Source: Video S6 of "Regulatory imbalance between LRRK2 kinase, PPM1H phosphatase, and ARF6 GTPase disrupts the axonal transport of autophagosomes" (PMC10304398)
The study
The authors film the movement of autophagosomes (autophagic vesicles) along axons of human iPSC-derived neurons, and ask how the Parkinson's-linked kinase LRRK2, the phosphatase PPM1H and the small GTPase ARF6 bear on it.

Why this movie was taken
It compares two conditions in neurons (iNeurons, KOLF2.1J line) with a heterozygous knock-in of the kinase-hyperactivating LRRK2-p.R1441H mutation. Top panel, "Mock": transient expression of CFP alone. Bottom panel, "ARF6-QL": transient expression of ARF6 Q67L-CFP, a GTP-locked, active form. The grey signal is EGFP-LC3B, which labels autophagosomes. Each panel shows a stretch of mid-axon (over 300 µm from the soma and over 100 µm from the axon tip) in live neurons at day 21, by spinning disk confocal at 37°C, 1 frame per second for 5 min. The clock reads min:s. Scale bar 10 µm. Yellow arrowheads are overlaid; the text available does not define them, nor say which end of the panel is toward the soma.

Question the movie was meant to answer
How do LC3-positive vesicles move along the axon in each of the two conditions, and does their movement differ?

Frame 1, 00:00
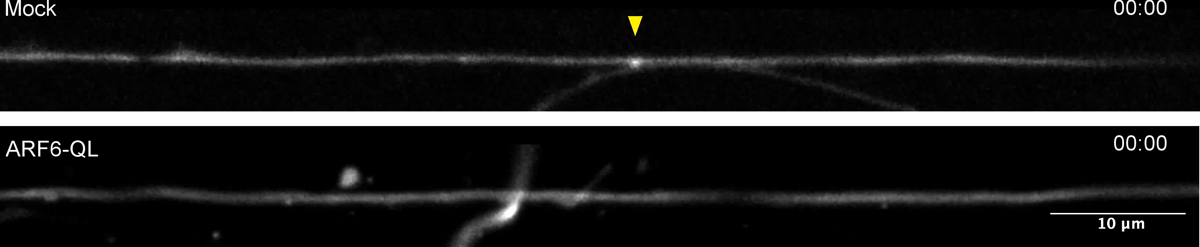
Each panel follows one axon of a human neuron, a long cable of microtubules with their plus ends toward the tip. EGFP-LC3B is diffuse in the cytosol as unlipidated LC3, and becomes concentrated when its lipidated form is anchored in an autophagosome membrane. From other work, axonal autophagosomes form mostly near the tip and are carried by dynein toward the soma, acidifying as they fuse with lysosomes. Kinesin rides on the same vesicles and must be held in check. Hyperactive LRRK2 phosphorylates Rab GTPases, which recruit the adaptor JIP4 and are thought to activate kinesin, setting up a tug-of-war that stalls transport. ARF6 binding to JIP4 is proposed to favour dynein, so locked-active ARF6 might restore steady travel in these R1441H neurons (reviewed in PMC12312394).

At the start, the mock axon carries one compact LC3 punctum, marked by the arrowhead, probably an autophagosome, though it sits where a thin neurite meets the axon and overlap could add signal. The ARF6-QL axon has no marked vesicle yet, but a broad, weak LC3 swelling lies in it some 5–6 µm from a fine side process, on the side away from the crossing neurite. That bright neurite crosses the axon, and the bodies beside it lie outside. A single frame cannot reveal motion, and soma direction is unknown.

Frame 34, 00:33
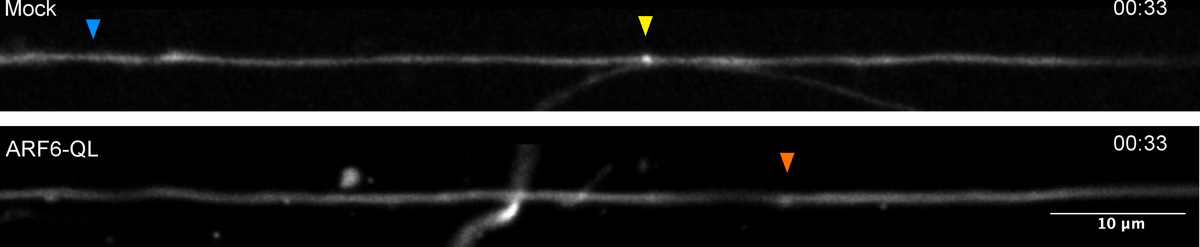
The two axons now show contrasting transport. In the mock axon, the original vesicle is nearly stalled, creeping only about 0.9 µm in 33 s. That small drift makes it more likely to be a real autophagosome than signal from the overlapping neurite. It could be held by opposing dynein and kinesin, as proposed for hyperactive LRRK2, but a tether or local obstacle would look similar. The track itself is not blocked everywhere: a second, faint LC3 vesicle is marked entering from one end and advancing about 5 µm in 5 s toward the stalled one.

In the ARF6-QL axon, an LC3 vesicle enters by 00:12 and covers about 29 µm by 00:33. It averages 1.4 µm/s, running near 1.6–2 µm/s at first, slowing to about 0.7 µm/s from 00:24 to 00:30, then picking up again, with no reversal or full stop. Such sustained runs suggest one motor type dominates, probably dynein if this vesicle is heading somaward. Kinesin reaches similar speeds, and the soma's direction remains unknown. The broad LC3 swelling present from the start has not moved, so not all LC3 cargo in this axon is mobile. One vesicle cannot establish ARF6's effect.

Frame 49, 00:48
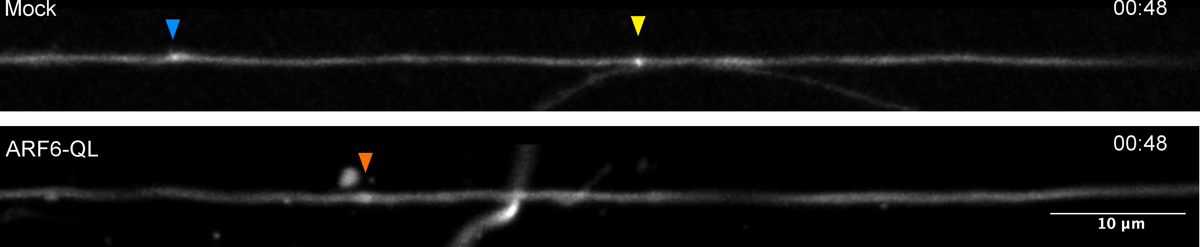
The ARF6-QL vesicle keeps running in one direction and speeds up. It covers about 31 µm in 15 s, rising from roughly 1.4 µm/s to about 2 µm/s or more. It passes the stationary LC3 swelling near 00:38 and the crossing neurite near 00:44 without pausing, so resident cargo does not block the track, and the process probably lies over or under the axon. Its motors are engaged with little effective opposition. Dynein remains the likely driver, but speed alone cannot identify it. A smaller, unmarked LC3 spot just past the neurite appears to step back about 1.3 µm near 00:36, then runs about 9 µm the usual way, until the faster vesicle reaches it near 00:48.

The mock axon transports its vesicles in fits and starts. The second vesicle barely moves from 00:33 to 00:40, then advances in uneven bursts, netting only about 6 µm. It now overlaps a pre-existing bright LC3 patch, so fusion cannot be distinguished from mere proximity. The original vesicle reverses its slow creep and moves about 0.7 µm toward it. Because axonal microtubules share one polarity, the second vesicle's pauses and bursts could reflect a dynein–kinesin contest, though motor detachment or local obstacles could also produce them.

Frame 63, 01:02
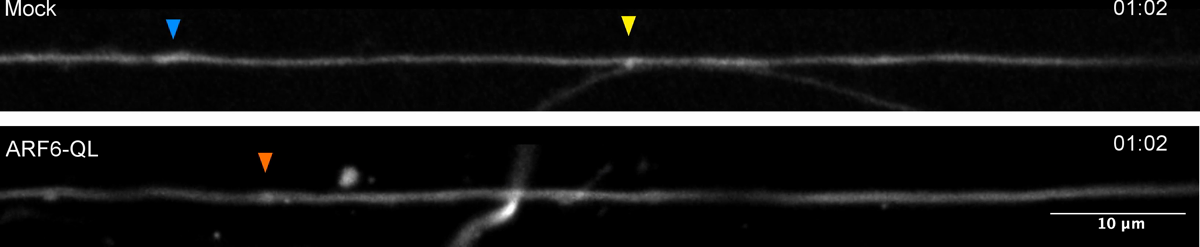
The second mock vesicle now shows that it can be driven both ways. It leaves the LC3 patch, runs about 11 µm toward the slow vesicle by 00:55, then reverses and returns to the patch by about 01:00, for almost no net progress. It peaks near 2.5 µm/s outward and exceeds 3 µm/s on the way back. On an axon's uniformly oriented microtubules, this suggests that dynein and kinesin are both available and dominate alternately, which favours motor competition over a simple obstacle. The patch persists while the faint vesicle is away, arguing against lasting fusion with all of it. The original vesicle creeps another 0.7 µm or so.

The ARF6-QL vesicle advances about 8 µm unevenly until 00:55, then stalls and drifts backward by about 0.7 µm. This qualifies the earlier idea of little effective opposition: active ARF6 does not abolish pausing. Motor detachment, opposing kinesin or a local obstacle could explain the stop, but unlike the mock vesicle it has not made a long reversal.

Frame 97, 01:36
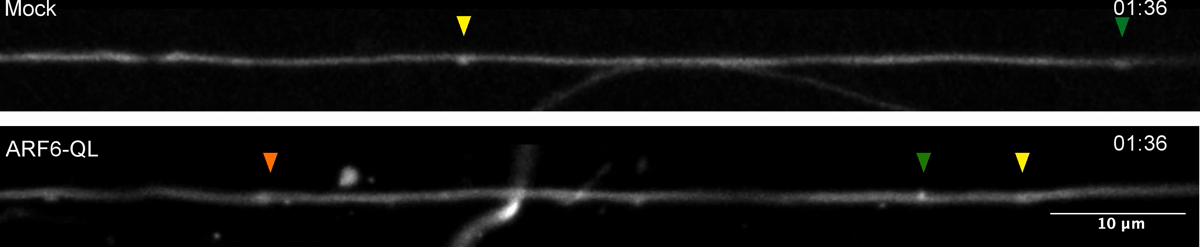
Two mock vesicles now change transport state. The original vesicle stays parked until about 01:15, runs about 8 µm in 5 s, pauses for 2–3 s near 01:22, then slows and nearly stalls again about 12 µm from its start. The spot at the neurite contact leaves with it, confirming a mobile LC3 vesicle. Its motors could therefore still work, with a regulatory hold, tether or obstacle releasing it. The second vesicle moves away from the persistent patch at about 0.8 µm/s and is lost near the end where it entered, further evidence against lasting fusion. A third vesicle appears at the opposite end.

In the ARF6-QL axon, a new vesicle enters by 01:10, halts near 01:13–01:16 with a backward step of about 0.7 µm, surges at about 1.3 µm/s, then settles near 0.65 µm/s, netting about 16 µm after 01:13; another is marked behind it. The first remains stalled, though a very faint LC3 signal seems to leave it near 01:13 and travel on out of the field. Its stop is therefore vesicle-specific or local. Both ARF6-QL runs and the released mock vesicle share one panel direction, also taken by LC3 vesicles in the study's wild-type control movies, so it is probably somaward and dynein-driven.

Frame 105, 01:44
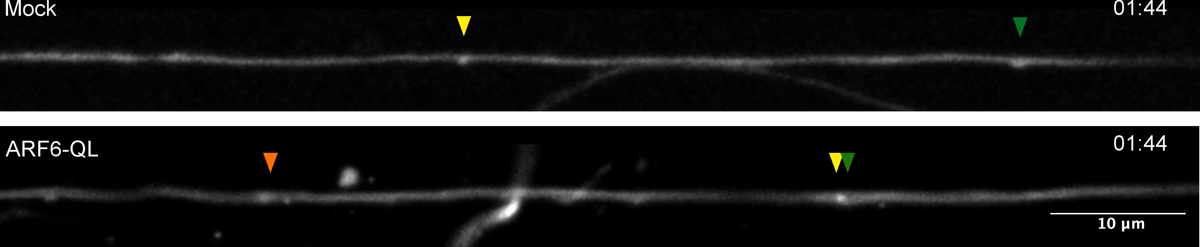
Vesicles moving at different speeds meet on a shared track. In the ARF6-QL axon, the trailing LC3 vesicle covers about 14 µm in 8 s, averaging 1.7 µm/s and exceeding 2 µm/s at times, while the brighter, more compact one ahead averages about 0.7 µm/s. The latter pauses near 01:40–01:41, then, as the newcomer arrives, covers more than 3 µm in the last 3 s. By 01:43 they lie less than 1 µm apart. The arrowheads imply overtaking, but the brighter spot still leads, with a dim shoulder behind it, so a simple catch-up that sets the leader moving is equally possible. Passing would suggest parallel microtubules; contact could lead to fusion, which is not resolved here. Both keep one net direction, while the first vesicle remains stalled farther along.

In the mock axon, the third vesicle holds briefly, then travels about 7.5 µm in that same panel direction at an uneven 0.5–1.7 µm/s, without reversing. R1441H mock axons can therefore still support directed runs, probably dynein-driven. The original vesicle remains parked, so the hold is again vesicle-specific or local.

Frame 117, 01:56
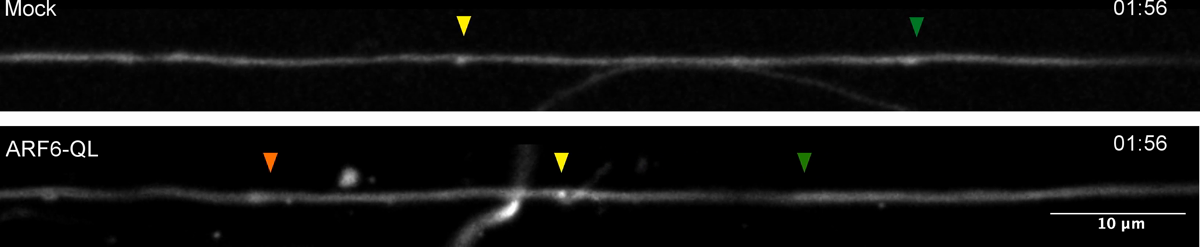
The two ARF6-QL vesicles that met now separate, which rules out lasting complete fusion. One compact LC3 vesicle leaves at once and covers about 20 µm in 12 s, averaging 1.7 µm/s with a surge above 2 µm/s near 01:50, until it nears the crossing neurite. The other advances only about 3 µm as a broad, dim swelling. The runner's speed matches the earlier trailing vesicle's, which fits the overtaking implied by the arrowheads. Yet its LC3 spot is bright and compact like the former leader's, and the laggard is dim and broad like the newcomer, so the leader more likely took up the run while the newcomer slowed. Contact could have released or recruited motors, though a focus change could mimic the swap. The broad swelling present since the start also moves, shifting about 3 µm to the fine side process; it sets off near 01:45, before the runner passes it near 01:53. The first vesicle stays parked until about 01:52, then creeps forward about 1 µm.

The third mock vesicle hesitates until 01:46, bursts at nearly 2 µm/s, then almost stalls from 01:52, netting about 8 µm. Intermittent dynein engagement or kinesin opposition could cause this; without a reversal, neither is favoured. The original mock vesicle stays parked.

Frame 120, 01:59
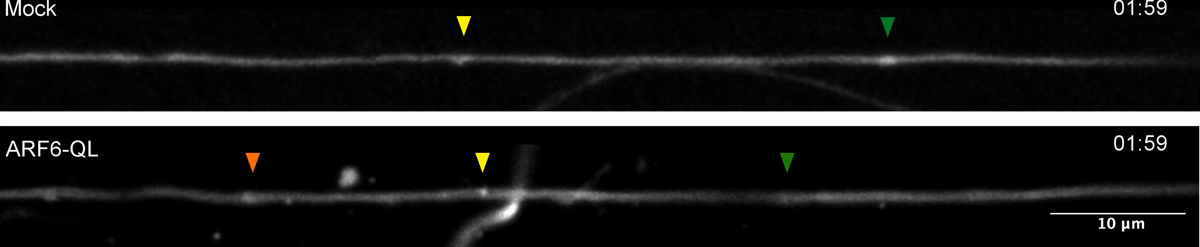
The mock axon's third vesicle re-engages its motors: it leaves its near-stall and moves about 2 µm in 3 s, at a fairly even 0.6–0.7 µm/s, in the same direction as before. Its LC3 spot also looks more compact, perhaps because it came into better focus. Resuming without a reversal fits a temporary loss of dynein engagement or a brief hold better than a switch to kinesin dominance, though balanced opposition remains possible. The original mock vesicle stays parked.

In the ARF6-QL axon, the fast vesicle passes the crossing neurite and covers about 6 µm in 3 s, slowing from roughly 2.4 to 1.4 µm/s without stopping. A second vesicle crossing there unhindered strengthens the view that the process does not obstruct the track. Behind it, the diffuse LC3 signal creeps about 1 µm. The first vesicle keeps creeping forward, about 0.5 µm in 3 s, while a fixed speck beside the axon holds its place, so this is slow vesicle transport, not axon drift. Its motors are probably re-engaging, well before the fast vesicle arrives.

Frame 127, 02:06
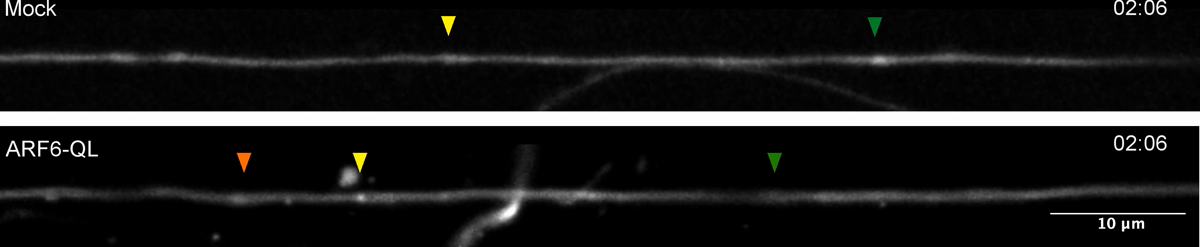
Motor engagement on the mock axon's third vesicle does not last. After its brief resumption it slows to an average near 0.1 µm/s, gaining less than 1 µm in 7 s without reversing. The restart was therefore a short burst, not a return to sustained transport, and weak or opposed dynein pulling fits as well as a local tether. The original mock vesicle steps about 1 µm in the same direction, while the LC3 patch farther along holds its place. This suggests slow vesicle movement, not whole-axon drift, though its spot is now faint and less precisely placed.

The fast ARF6-QL vesicle keeps running, about 9 µm in 7 s. It slows to 0.9–1.2 µm/s, picks up to about 1.6 µm/s after 02:02, then eases to near 1 µm/s without pausing or reversing. Such modulation could reflect a changing number of engaged motors or local load. The first vesicle ahead continues its slow advance, about 0.8 µm with a hesitation near 02:02–02:04, and about 9 µm still separates them. Its slow sliding fits weak or intermittent motor engagement. The diffuse LC3 signal behind creeps about 1 µm early, then holds.

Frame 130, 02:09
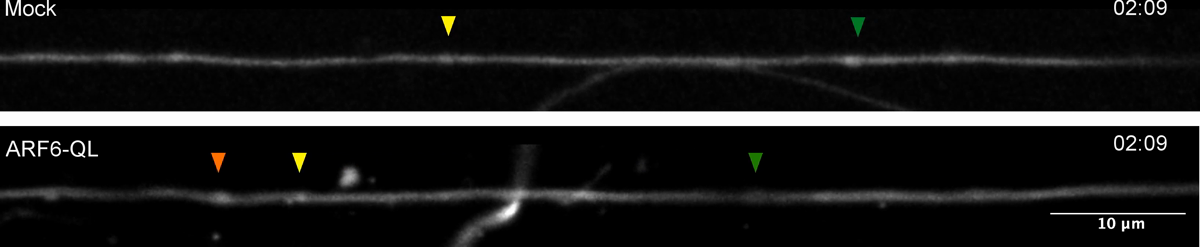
The ARF6-QL axon's first vesicle speeds up in its original direction. After sliding only about 2.5 µm since 01:52, its LC3 swelling now shifts about 1.2 µm in 3 s. The fast vesicle behind it is still some 6 µm away, so no collision started this movement. A strengthening dynein grip or release of a local hold is more likely, and the site evidently did not block it permanently. If dynein is the driver, this fits active ARF6 favouring recovery, but mock vesicles restart too.

The fast vesicle continues at about 1.2–1.3 µm/s, then nearly 1.8 µm/s, without pausing. The diffuse LC3 signal farther back is marked as creeping about 1.4 µm, though its centre is hard to place.

In the mock axon, the third vesicle leaves its near-stall after 02:07 and gains about 2 µm in uneven steps, peaking near 1.2 µm/s. This second restart in the same direction, again without reversal, suggests intermittent motor engagement. The original vesicle stays parked.

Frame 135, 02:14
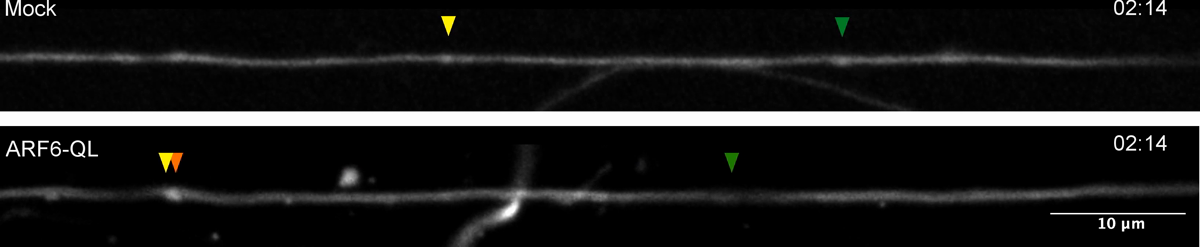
In the ARF6-QL axon, the fast LC3 vesicle catches the first vesicle, and the two then travel together. The fast vesicle covers about 10 µm in 5 s, at 2–3 µm/s until contact near 02:12. The first vesicle has kept up its slow slide until then, moving nearly 1 µm more. From contact it runs at about 1.3 µm/s, leaving no bright swelling behind, while the newcomer slows to match. Contact therefore did not start its movement, but coincides with a clear gain in speed. The newcomer could have tethered to it or begun fusing, letting engaged motors, probably dynein, pull both. Because the first vesicle was already accelerating, a motor recovery of its own is also possible. Their LC3 signals overlap within the resolution limit at contact, so fusion is not established. The diffuse signal behind is too faint to time its marked advance reliably.

In the mock axon, the third vesicle again fails to sustain its restart: it nearly stalls, then creeps about 1 µm in the same direction late on, while the original vesicle stays parked.

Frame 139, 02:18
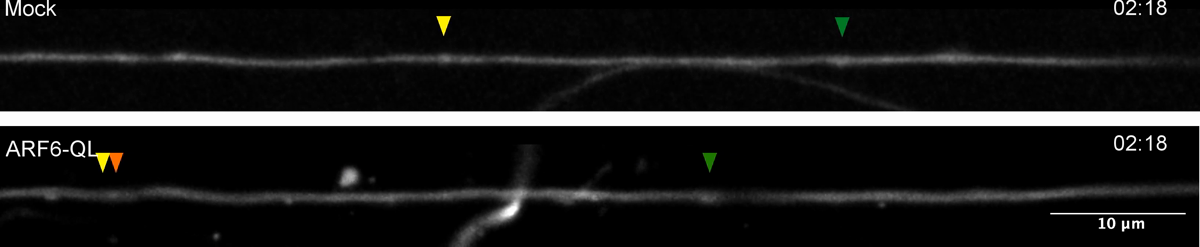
In the ARF6-QL axon, the two vesicles that met keep travelling together but have not fully fused. Their single bright LC3 swelling stretches into two parts by 02:15, and the spots stay about 1 µm apart. Both cover roughly 4.5 µm in 4 s, near 1 µm/s or slower at first and about 2 µm/s in the last second, without reversing. Autophagosomes can be 0.5–1 µm wide, so their surfaces may nearly touch: a short tether could link them, or each could have its own engaged motors, likely dynein. Their LC3 signal fades late on, making those positions less certain. Behind them, the slow vesicle advances about 1.6 µm in steps and becomes somewhat easier to see.

In the mock axon, the third vesicle stalls completely, ending its late creep, and the original shifts only about 0.3 µm, essentially still parked.

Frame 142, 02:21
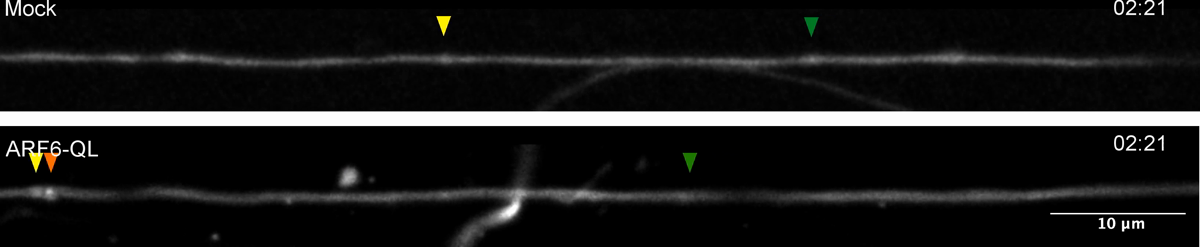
In the ARF6-QL axon, the two LC3 vesicles remain separate but travel as a matched pair. Both cover nearly 5 µm in 3 s, accelerating together from about 1 to 2 µm/s, with their centres about 1 µm apart. This coordination could reflect a mechanical link or similar motor engagement, probably dynein. Their spots brighten again, so the previous fading was probably a focus change rather than LC3 loss. The leader passes a stationary LC3 patch without pausing, and the trailer then overlaps it, which may explain some of its final brightness. The slower vesicle behind keeps creeping at about 0.5 µm/s, though it is faint.

In the mock axon, the third vesicle holds until 02:19, then restarts in its usual direction, covering about 2 µm in 2 s. Another restart without reversal again favours intermittent motor engagement or a temporary hold, while the original vesicle stays parked.

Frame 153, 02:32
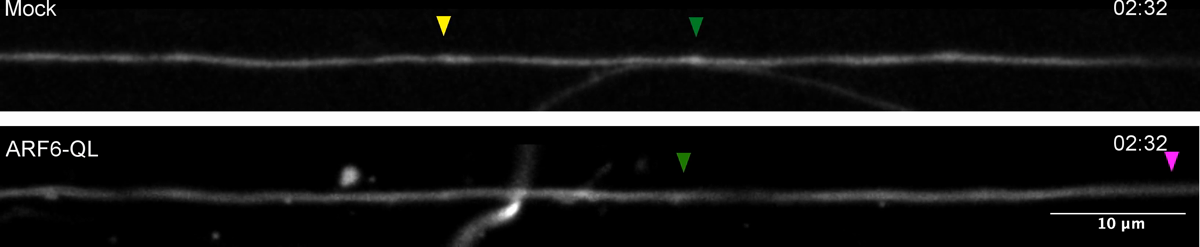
The mock axon's third vesicle achieves its longest sustained run of recent frames, covering about 8.6 µm in 11 s without reversing. It slows to about 0.3 µm/s near 02:24, then builds to roughly 1 µm/s, consistent with renewed motor engagement, probably dynein. Its earlier stalls therefore did not reflect permanently failed transport machinery. It keeps moving into the stretch where the neurite meets the axon, so that contact is not a barrier so far; its brighter LC3 spot there could reflect signal overlap or better focus. The original vesicle ahead stays parked.

In the ARF6-QL axon, the paired vesicles leave the field within about 2 s, consistent with their previous speed near 2 µm/s. The LC3 patch remains in place, dimmer than when the trailer overlapped it, so they passed without removing it. The slow vesicle is now essentially stalled, shifting at most 0.5 µm late, again showing that active ARF6 does not abolish pauses. Another vesicle is marked entering upstream, but its LC3 spot is not yet distinct.

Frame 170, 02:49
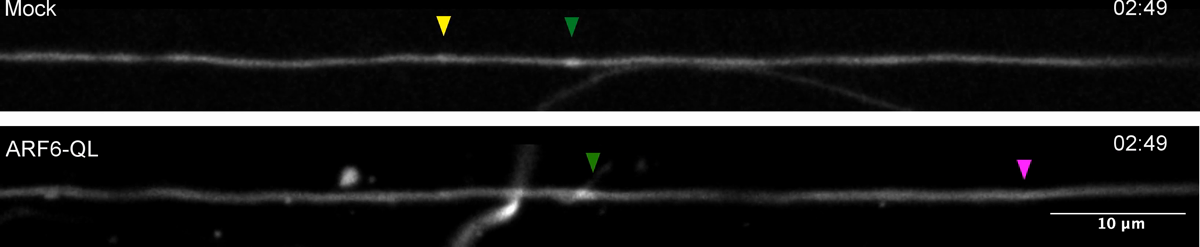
Two vesicles slow where thin processes meet their axons. In the mock axon, the third vesicle covers about 3 µm in 3 s, then creeps only about 2.5 µm over the next 10 s at the neurite contact. It leaves at about 0.9 µm/s, without reversing. The original vesicle was held in this same stretch until 01:15, so a local influence seems plausible, although intermittent dynein engagement fits equally well. It still parks more than 9 µm ahead.

In the ARF6-QL axon, the slow vesicle restarts, runs about 6–7 µm in 8 s, peaking near 1.2 µm/s, then stalls from 02:40. It has reached the LC3 swelling that moved to the fine side process before 01:56 and stayed there, and the signal at the site rises by about as much again. Two LC3 cargoes are therefore now held together, touching or simply overlapping; fusion is not shown. The fast vesicle passed through, so this is no absolute block. The upstream vesicle appears from about 02:37 as a faint, broad LC3 swelling keeping pace with its marker, advancing about 11 µm in all at 0.5–1 µm/s.

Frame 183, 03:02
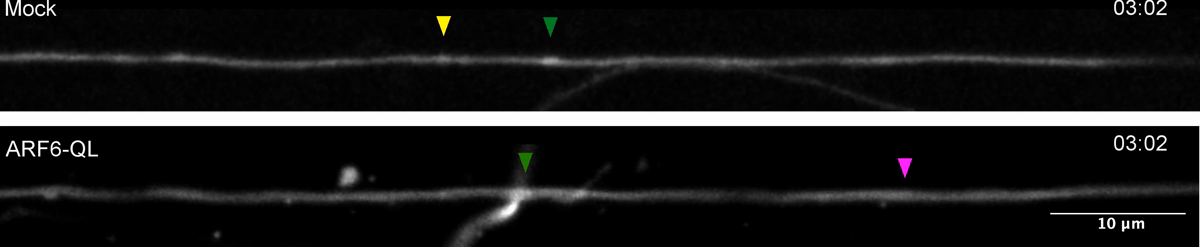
In the ARF6-QL axon, the slow vesicle regains traction and leaves the side process, apparently together with the LC3 swelling already held there. The pair holds until about 02:56, then moves roughly 5 µm by 03:02 at about 1 µm/s in the usual direction. Signal at the site falls back to its level before either arrived, so neither cargo stays behind; they may be tethered, fused or released together. Renewed dynein engagement or the end of a local hold would both fit, and the delay of nearly 20 s after meeting shows that contact does not trigger an immediate run. The LC3 spot stops again against the near side of the crossing neurite. The upstream vesicle's faint, broad swelling follows its marker for about 9 µm at an uneven 0.4–1.2 µm/s.

In the mock axon, the third vesicle moves about 1.5 µm by 02:53, then stalls completely, about 8 µm behind the still-parked original. This stop lies several micrometres beyond the neurite contact, so contact cannot explain all its pauses; intermittent motor engagement or opposing motors become more plausible, though an unseen obstacle remains possible.

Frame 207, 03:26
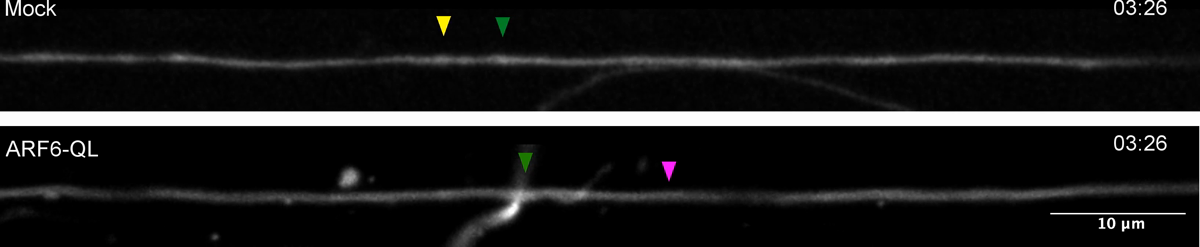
The mock axon's third vesicle finally breaks a stall of roughly half a minute. It stays put until at least 03:22, then covers about 3.5 µm by 03:26, near 0.9 µm/s, in its usual direction. The compact LC3 spot leaves its resting site, so the hold was reversible. Another restart without reversal favours re-engaged motors, probably dynein, or a released tether, although balanced opposing motors could also produce the long hold. The original vesicle, still parked, is now only about 4 µm ahead.

In the ARF6-QL axon, the slow cargo stays stationary for all 24 s: extra LC3 signal remains fixed against the near side of the crossing neurite. Earlier vesicles passed this site, so the hold is probably specific to this cargo. The upstream vesicle advances about 17 µm at 0.5–1.1 µm/s without a long pause, faint but traceable as a broad LC3 swelling several micrometres across. Long pauses therefore occur in both conditions; how often they occur matters more than any single stop.

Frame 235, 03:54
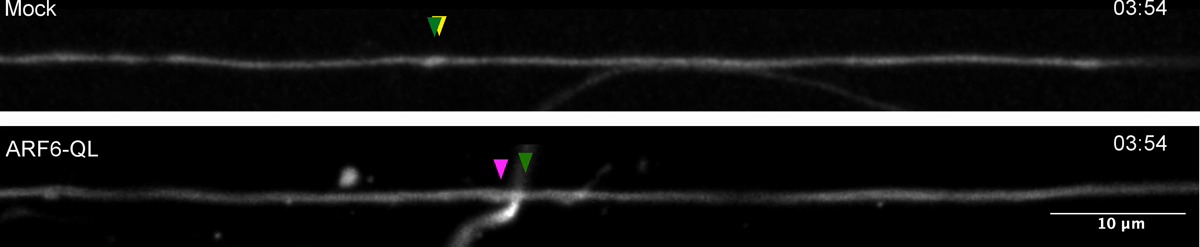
In the mock axon, the third LC3 vesicle reaches the parked original and stops with it. It closes the last 4.4 µm by 03:31, near 0.9 µm/s, and the two then form one brighter LC3 spot that stays put until at least 03:49 and shifts only about 0.5 µm by 03:54. They may be tethered, fusing or simply overlapping below the resolution limit. A local obstacle could hold both, or the original's tether or opposed motors could now restrain the pair. Contact in the ARF6-QL axon near 02:12 was instead followed by joint travel, so meeting another vesicle does not itself dictate stopping or running.

In the ARF6-QL axon, the upstream vesicle's faint swelling advances about 13 µm without reversal, slowing to roughly 0.3 µm/s between the side process and crossing neurite, and reaches the slow cargo held there near 03:50. The held LC3 spot then leaves its resting place at about 03:52 and lies about 2 µm farther on by 03:54. The slow cargo's marker still sits at the crossing, but nothing distinct remains beside the neurite. Arrival and release thus nearly coincide, and passing is not resolved.

